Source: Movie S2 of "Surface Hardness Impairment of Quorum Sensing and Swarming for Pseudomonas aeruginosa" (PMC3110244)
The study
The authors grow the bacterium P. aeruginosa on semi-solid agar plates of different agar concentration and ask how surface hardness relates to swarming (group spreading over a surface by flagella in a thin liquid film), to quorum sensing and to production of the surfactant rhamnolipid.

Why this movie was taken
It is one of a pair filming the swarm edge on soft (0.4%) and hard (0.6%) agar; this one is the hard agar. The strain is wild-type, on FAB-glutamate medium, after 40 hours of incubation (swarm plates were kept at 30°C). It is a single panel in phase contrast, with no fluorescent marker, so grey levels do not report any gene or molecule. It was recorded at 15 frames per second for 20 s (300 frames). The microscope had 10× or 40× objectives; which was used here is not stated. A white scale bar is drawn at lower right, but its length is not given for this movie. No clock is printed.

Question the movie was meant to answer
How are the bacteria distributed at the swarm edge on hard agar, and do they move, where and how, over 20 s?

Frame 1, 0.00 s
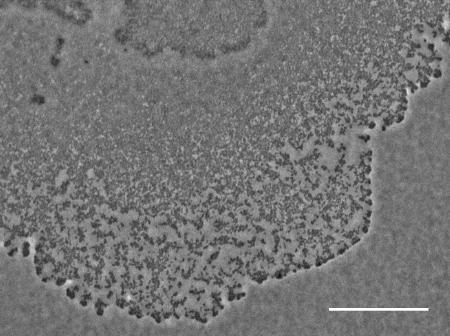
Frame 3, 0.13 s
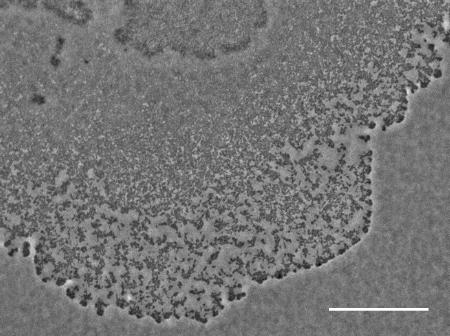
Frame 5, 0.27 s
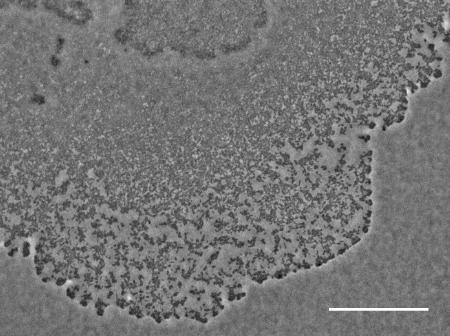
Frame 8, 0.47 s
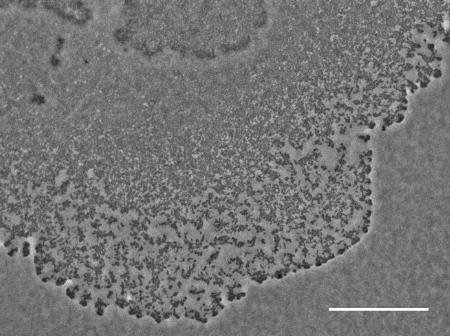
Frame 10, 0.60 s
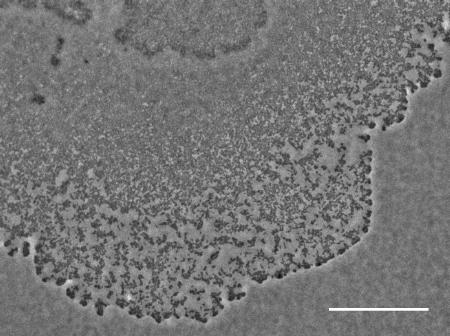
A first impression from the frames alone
Cell mobility falls toward a fixed front, and no zone shows swimming. Seen: the rim clumps and border stay in register for 20 s, the small clusters behind them reshape over seconds, and the right-hand lobe and crowded layer rearrange most. Nothing scrambles within a few frames. Established: freely swimming P. aeruginosa would cross body lengths between frames. Inference: the film probably thins toward a pinned contact line, so menisci hold cells ever more tightly outward. A swarm on hard agar would then be limited by trapping of cells at its edge, not by a shortage of cells. Adhesion or matrix that is stronger at the rim could give the same gradient.

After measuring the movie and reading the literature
Cells at a hard-agar swarm rim stay put
In one film of a Pseudomonas swarm on hard agar, 25 of 28 cell clumps at the outermost rim kept their pattern for about 19 seconds against 11 of 71 in the band behind, with no visible swimming; this is a step at the rim and not a smooth gradient, and similar holding of edge cells is known in other swarming bacteria.

The first reader proposed that on hard agar cell mobility falls steadily toward a fixed front, with no swimming, because a thinning film traps cells. The cause cannot be tested here: film height was not measured, nothing was added at the border, and there is one hard-agar field.

What is seen is a still rim and a still front. Of 28 rim clumps, 25 keep their pattern from the first to the last second, against 11 of 71 in the band behind. The rim changes less than the next band in 9 of 9 sectors. The border shifts by a median 0.1 px in 19 s, while on soft agar it advances 2.05 px. A caution: rim clumps are larger and darker, which itself preserves a pattern. In strictly matched pairs the rim is stiller in 10 of 13, p=0.11, so part of the effect may be size and contrast.

The gradient is not supported. From 30 to 105 px mobility does not rise with distance, and with contrast controlled it falls inward. A seeming rise deeper in disappears in contrast-matched tiles (17 of 43 pairs). A weak rise at 14-30 px is not significant once contrast is controlled. The right-hand lobe resembles the upper-right arm.

Fast motion is much weaker than on soft agar, where an active band lies just behind the rim. Faint synthetic swimmers at 1 px per frame were nearly invisible, so "no swimming" means no abundant, well-contrasted swimming.

For the rim I prefer the meniscus at about 0.5. On soft agar 25 of 35 rim clumps keep their shape while moving outward, so rim cells there are not fixed to the agar. But 22 of 28 deep clumps also move outward, so this is carriage by the film and not proof of capture at the line. Adhesion formed only on hard agar remains possible. Whether trapping, rather than cell supply, limits the swarm is untested.

The source paper says many motile cells were seen on both agars and that hard-agar edges consist of aggregates. Its edge figures are stills, and S3 shows the centre. In the passages I read it gives no zones, still rim or front displacement. The idea is known elsewhere: in Bacillus subtilis, leading-edge cells are described as clamped by the meniscus, with decorrelation time plotted by position, and capillary pinning slows Pseudomonas swimming in thin films. What is left is one further case, in P. aeruginosa on hard agar, of modest interest.

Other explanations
(1) Adhesion, pili or matrix holding the rim (0.2). For: rim clumps are dark and compact; such a bond could form on hard agar only. Against: soft-agar rim clumps travel (25 of 35). Not excluded on hard agar; untested.
(2) Clump size, thickness or contrast with a static halo (0.2, raised after the strict match). For: contrast correlates with loss, rho -0.65 to -0.77 in the wider bins; strict pairs only 10 of 13, p=0.11; some large deep clumps are also still. Against: median difference stays positive, and 9 of 9 sectors agree.
(3) Non-growing, non-flagellated or dead rim cells (0.05). Nothing specific for it; no viability marker; untested.
(4) Codec, drift or focus artefact (0.05). Against: stable agar, and the soft-agar movie in the same format shows motion. For: slow loss of contrast.
Absence of swimming: low magnification or faint cells could hide swimmers. The bar fits 10x (200 um) or 40x (50 um) on the named camera; inference.

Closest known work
Nearest, PMC5296600 (passages read; Bacillus subtilis, 2017): leading-edge cells 'so strongly clamped that they are transiently immobilized due to the asymmetry of the liquid meniscus', similar pinning noted in several species, and inverse decorrelation time plotted against position. Same: immobile front cells, meniscus idea, method. Differs: its fastest cells lie in the foremost millimetre of an advancing front. Left as new: one P. aeruginosa hard-agar field with a stalled front, a clump-wide still rim and no detectable swimming behind it.
PMC4725831 (passages read; P. protegens): film thinning and capillary pinning slow and nearly stop swimming; porous ceramic, not swarming.
PMC10540860 (passages read; review): reports phases of P. aeruginosa swarm expansion with low single-cell speed at the edge (Madukoma et al. 2019, not opened); no still rim in passages read.
PMC4616241 (passages read; B. subtilis): water surface tension restrains the colony until surfactant weakens it.
PMC6202419 (passages read; Serratia): cells sometimes immobilised near the upper surface.
PMC6491038 (search abstract only): thin-film theory of swarm expansion.

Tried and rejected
Tried: duplicate frames and drift; decorrelation maps, too contrast-dependent to read directly; binned autocovariance with a cell-free floor; clumps by size class, loose matching and strict pairs; fast residuals and activity over time; front displacement; synthetic swimmers; contrast-matched tiles.
Rejected: a smooth outward fall in mobility; faster motion at 105-160 px (gone after contrast matching, 17 of 43); a special lobe; drift as the cause.
Withdrawn from my first draft: that rim clumps riding outward on soft agar is specific to the contact line (deep clumps also move outward, 22 of 28), and that the size-matched rim difference is secure.
Unresolved: scale, film height, cell-level tracks. PMC2884246 was not in the open collection. All ten searches used.

